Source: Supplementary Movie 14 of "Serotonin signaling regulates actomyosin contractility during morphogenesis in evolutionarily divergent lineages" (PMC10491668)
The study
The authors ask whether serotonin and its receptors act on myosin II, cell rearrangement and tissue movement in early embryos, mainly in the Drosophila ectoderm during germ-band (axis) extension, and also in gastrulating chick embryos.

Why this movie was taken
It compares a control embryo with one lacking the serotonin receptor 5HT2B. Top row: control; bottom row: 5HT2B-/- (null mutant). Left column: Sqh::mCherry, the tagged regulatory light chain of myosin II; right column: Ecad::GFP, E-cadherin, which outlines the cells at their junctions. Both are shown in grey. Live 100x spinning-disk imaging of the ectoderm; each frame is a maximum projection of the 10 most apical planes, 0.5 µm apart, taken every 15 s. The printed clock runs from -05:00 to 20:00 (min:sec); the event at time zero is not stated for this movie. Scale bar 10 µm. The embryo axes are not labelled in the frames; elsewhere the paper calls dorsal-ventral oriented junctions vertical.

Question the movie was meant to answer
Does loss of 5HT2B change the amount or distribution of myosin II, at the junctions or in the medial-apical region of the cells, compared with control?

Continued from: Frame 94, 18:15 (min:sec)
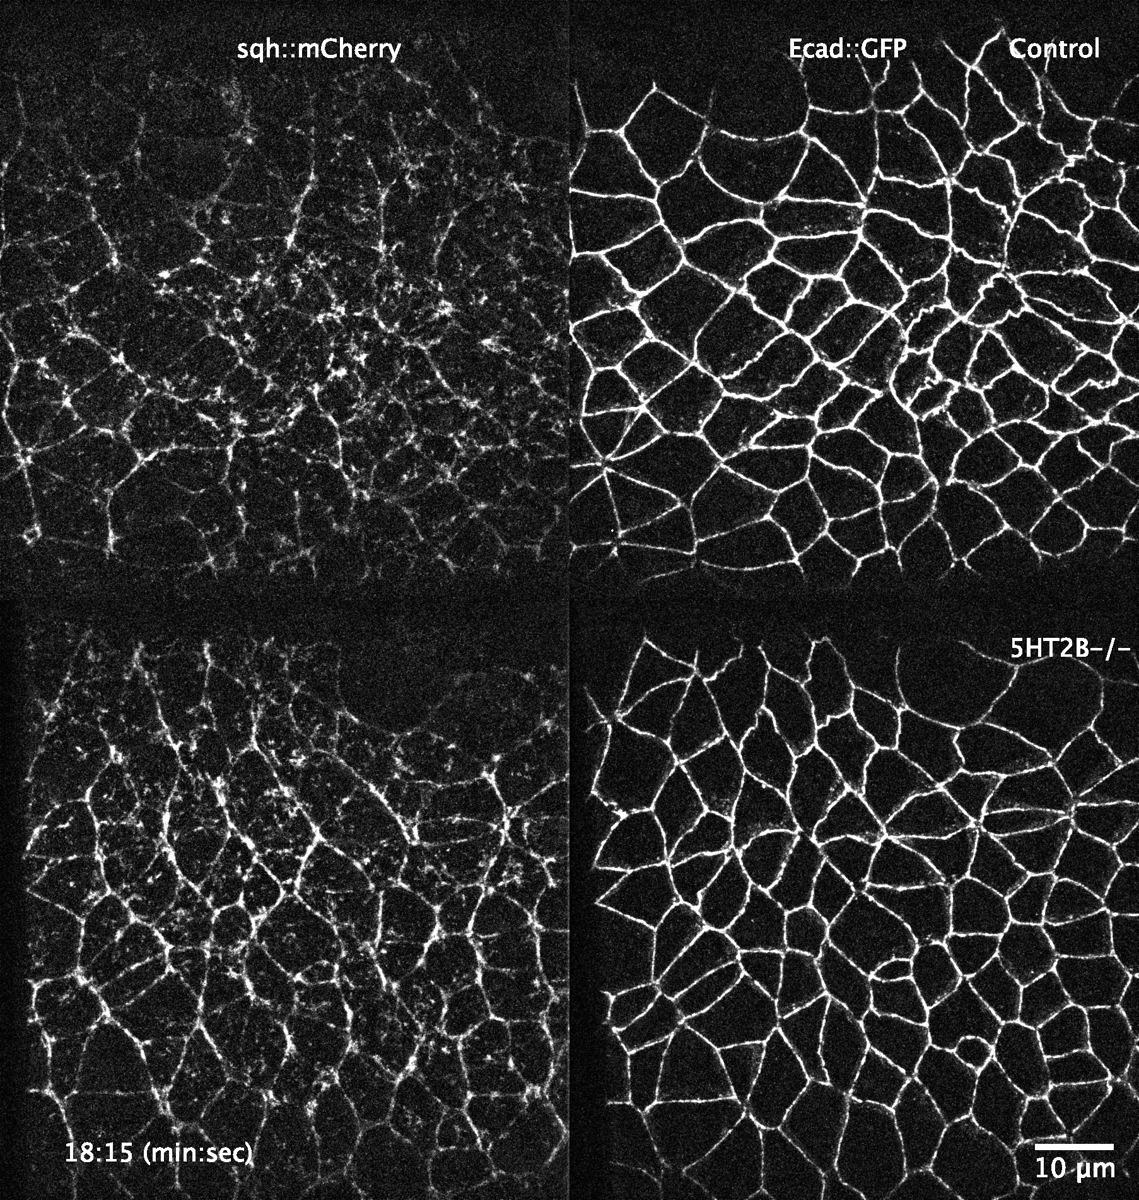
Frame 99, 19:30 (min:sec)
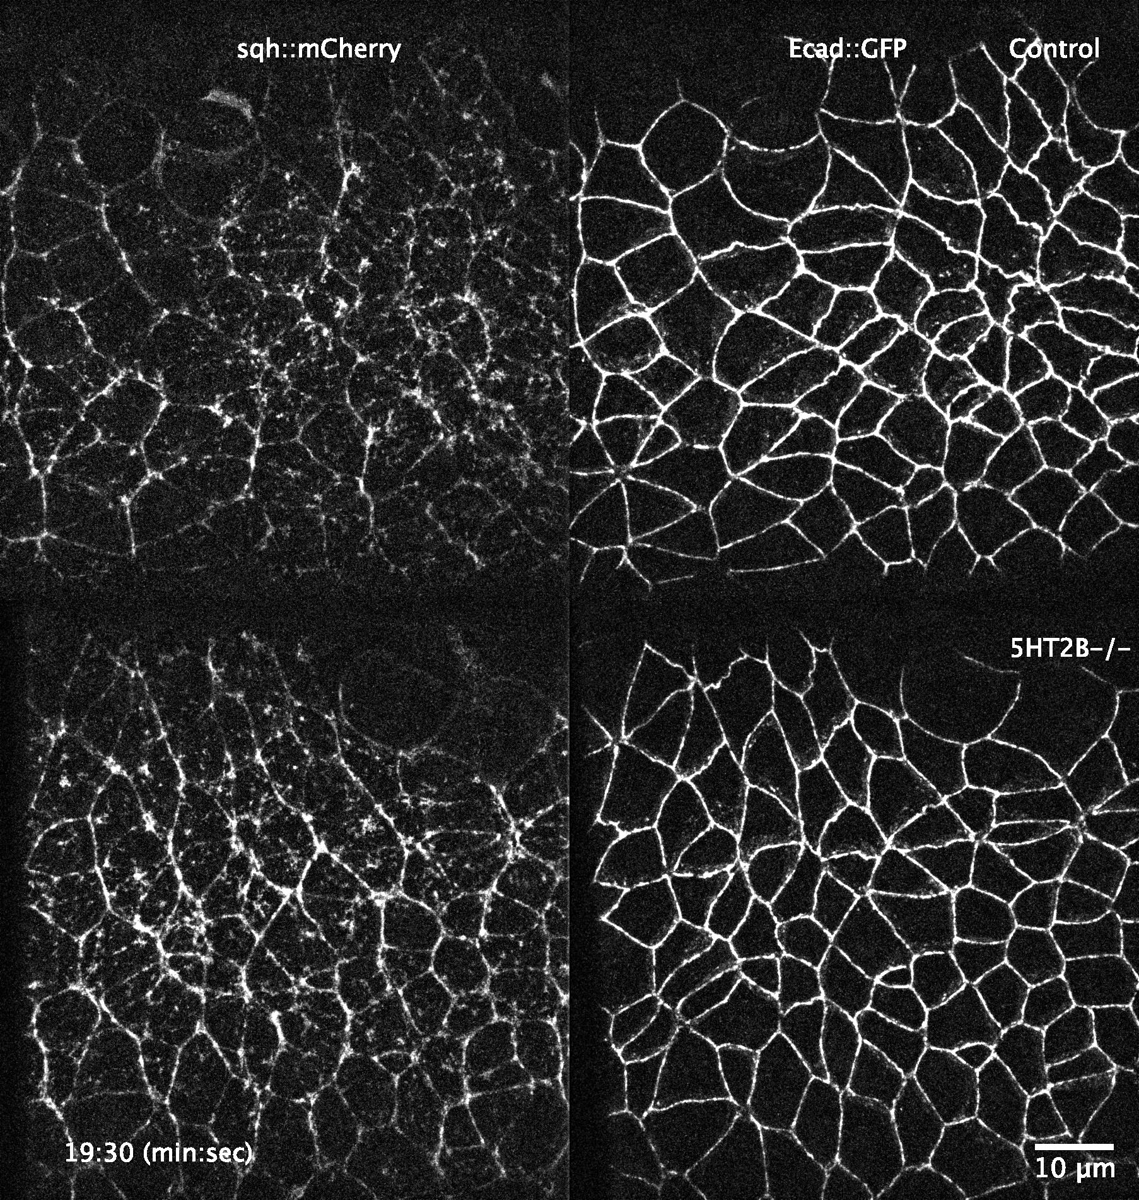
At least one control cell appears to be dividing, a use of myosin II separate from intercalation. Far from the formerly stretched edge, a Sqh band about 13 µm long lies across a large rounded cell by 18:30 and shortens steadily to roughly half that by 19:30. This is probably a contractile ring, since its narrowing is directional rather than flickering. A neighbouring cell also rounds, perhaps entering mitosis.

The crowded apices still contract at 18:45, then open from 19:00 to 19:30, leaving one small crumpled cell, so even a group contraction is reversible. Vertical Sqh lines re-form elsewhere. The five-cell vertex now begins to resolve: E-cadherin fills in a transverse contact between two formerly separated cells, growing from about 1.5 µm at 18:45 to 2.5 µm at 19:15 to 19:30. That is the extension step of a neighbour exchange, completed here under modest control myosin.

5HT2B-/- cells retain more junctional myosin, strongest around 18:45 to 19:00, then with prominent medial clumps around the small central apices at 19:30. One small, round apex flattens into a narrow lens, a local shape change. A large cell at the mutant's far edge is also rounded with a faint Sqh ring, possibly mitotic. Central cells shift only 1 to 2 µm.

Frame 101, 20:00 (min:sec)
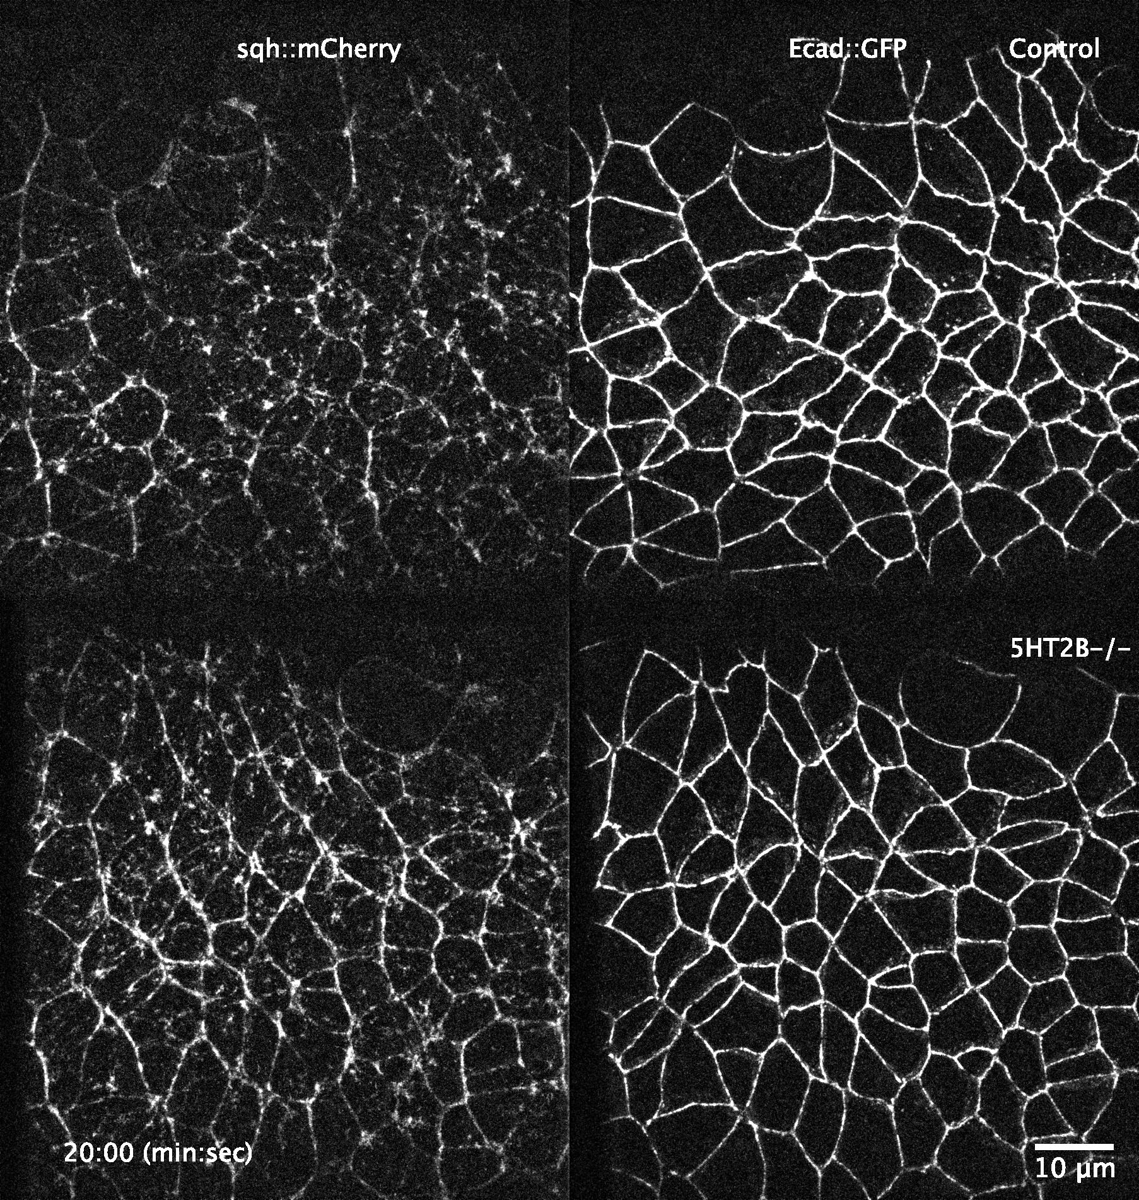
The dividing control cell keeps closing its probable contractile ring: the Sqh band shortens from about 6 µm to 4 µm, supporting cytokinesis. Elsewhere, control cells keep trading local apical pulls. One narrow, jagged group opens between 19:45 and 20:00, while Sqh clusters collect around kinked contacts farther from the formerly stretched edge. At the former five-cell vertex the new transverse contact reaches about 3.5 µm, so that cluster has resolved along the probable body axis.

5HT2B-/- cells shift from dense central medial clumps to long, continuous junctional lines, with medial myosin persisting nearby. One contact at the far edge folds more tightly, but most stay straight and central cells move 1 µm or less. The rounded mutant cell shows no clear band, so mitosis there remains unproven.

Over 25 minutes, receptor loss goes with about half as much myosin II again along junctions and a smaller, less steady medial excess, while polarity and turnover persist. The mutant sheet also started several minutes older. 5HT2B may therefore limit myosin activation, directly or indirectly, though one embryo per genotype cannot establish this and Rho1 and Rok are not imaged.

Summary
Ectodermal cells balance two actomyosin pulls on their E-cadherin belts: junctional cables, which in the germ band are known to shrink vertical contacts, and pulsing medial-apical networks. The control sheet is first swept some 37 µm toward one edge and stretched, probably by mesoderm invagination, then from about -01:00 converges, and from about 05:00 slides along its long axis. Control Sqh builds quickly along probable vertical junctions until 01:30, then more slowly in both pools until about 09:00 to 11:00. Cells exchange neighbours: a vertical junction closes by about 05:45, and a five-cell vertex resolves into a new transverse contact between 18:45 and 20:00. From about 10:45, contacts buckle and small groups of apices contract and reopen (13:45 to 14:30, 18:15 to 19:30), probably through local myosin pulses. One control cell apparently divides (18:30 to 20:00).

5HT2B-/- cells carry abundant Sqh from the first frame, already converging while the control is still being stretched. Long vertical lines, vertices and medial clumps rise and fall locally, so polarity and turnover persist. After 05:00 these cells drift little, but they exchange neighbours (05:45 to 09:00) and their sheet narrows nearly as fast as the control. Both sheets stay sealed.

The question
Yes for these two embryos, with a clear junctional excess and a weaker medial one. Junctional Sqh in the mutant is about 2.4 times the control's at -05:00, falls to about 1.5 times by 09:00 and stays there. Medial Sqh is about twice the control's at first, nearly equal around 10:30, and 1.1 to 1.3 times afterwards. Distribution changes less: mutant Sqh still favours probable vertical junctions, by about 1.4 to 1.6 times over transverse ones; the control's bias is similar until about 16:15 and weaker late on.

The sheets are not at the same stage. Judged by the end of stretching, which wild-type ectoderm goes through early in extension (PMC11081494), the mutant is at least four minutes ahead. Compared five minutes apart, the early excess shrinks to about a quarter, but the later junctional excess of about half remains, so delay alone does not explain it. The movie shows one embryo each. Among the paper's companion movies, one knocking down 5HT2B also starts with more junctional Sqh than its control but nearly loses the difference by 18:30, and another movie's control displays Sqh as bright as this mutant's, so embryo or display variation is large. Rho1 and Rok are not shown; reduced restraint on them is an inference.

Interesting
1. Control contacts crumple more than mutant contacts despite less junctional myosin (13:00, 16:15). Higher junctional tension may keep mutant belts taut, or control cells may be compressed by faster tissue flow. Moderately sure of the difference, unsure of its cause. Laser-cut junctions and compare recoil, alongside contact straightness in matched regions.

2. Mutant cells drift three to four times less than control cells between 05:00 and 13:00, yet from 05:00 to the end their sheet narrows nearly as much and lengthens by about two thirds as much. Most of the difference is therefore bulk transport, which may depend on distance from the posterior pull or on genotype. Sure of the motion, unsure of the cause. Track whole embryos aligned to a landmark, counting neighbour exchanges.

3. E-cadherin reverses rank: control belts are fainter and patchier at -05:00, match the mutant's around 04:00 to 05:00, and are about a quarter brighter from 10:30. Excess myosin may limit E-cadherin accumulation or speed its turnover; focus or expression could also explain it. Low confidence. Quantify Ecad::GFP in several stage-matched embryos and measure recovery after photobleaching, with and without Rok inhibition.

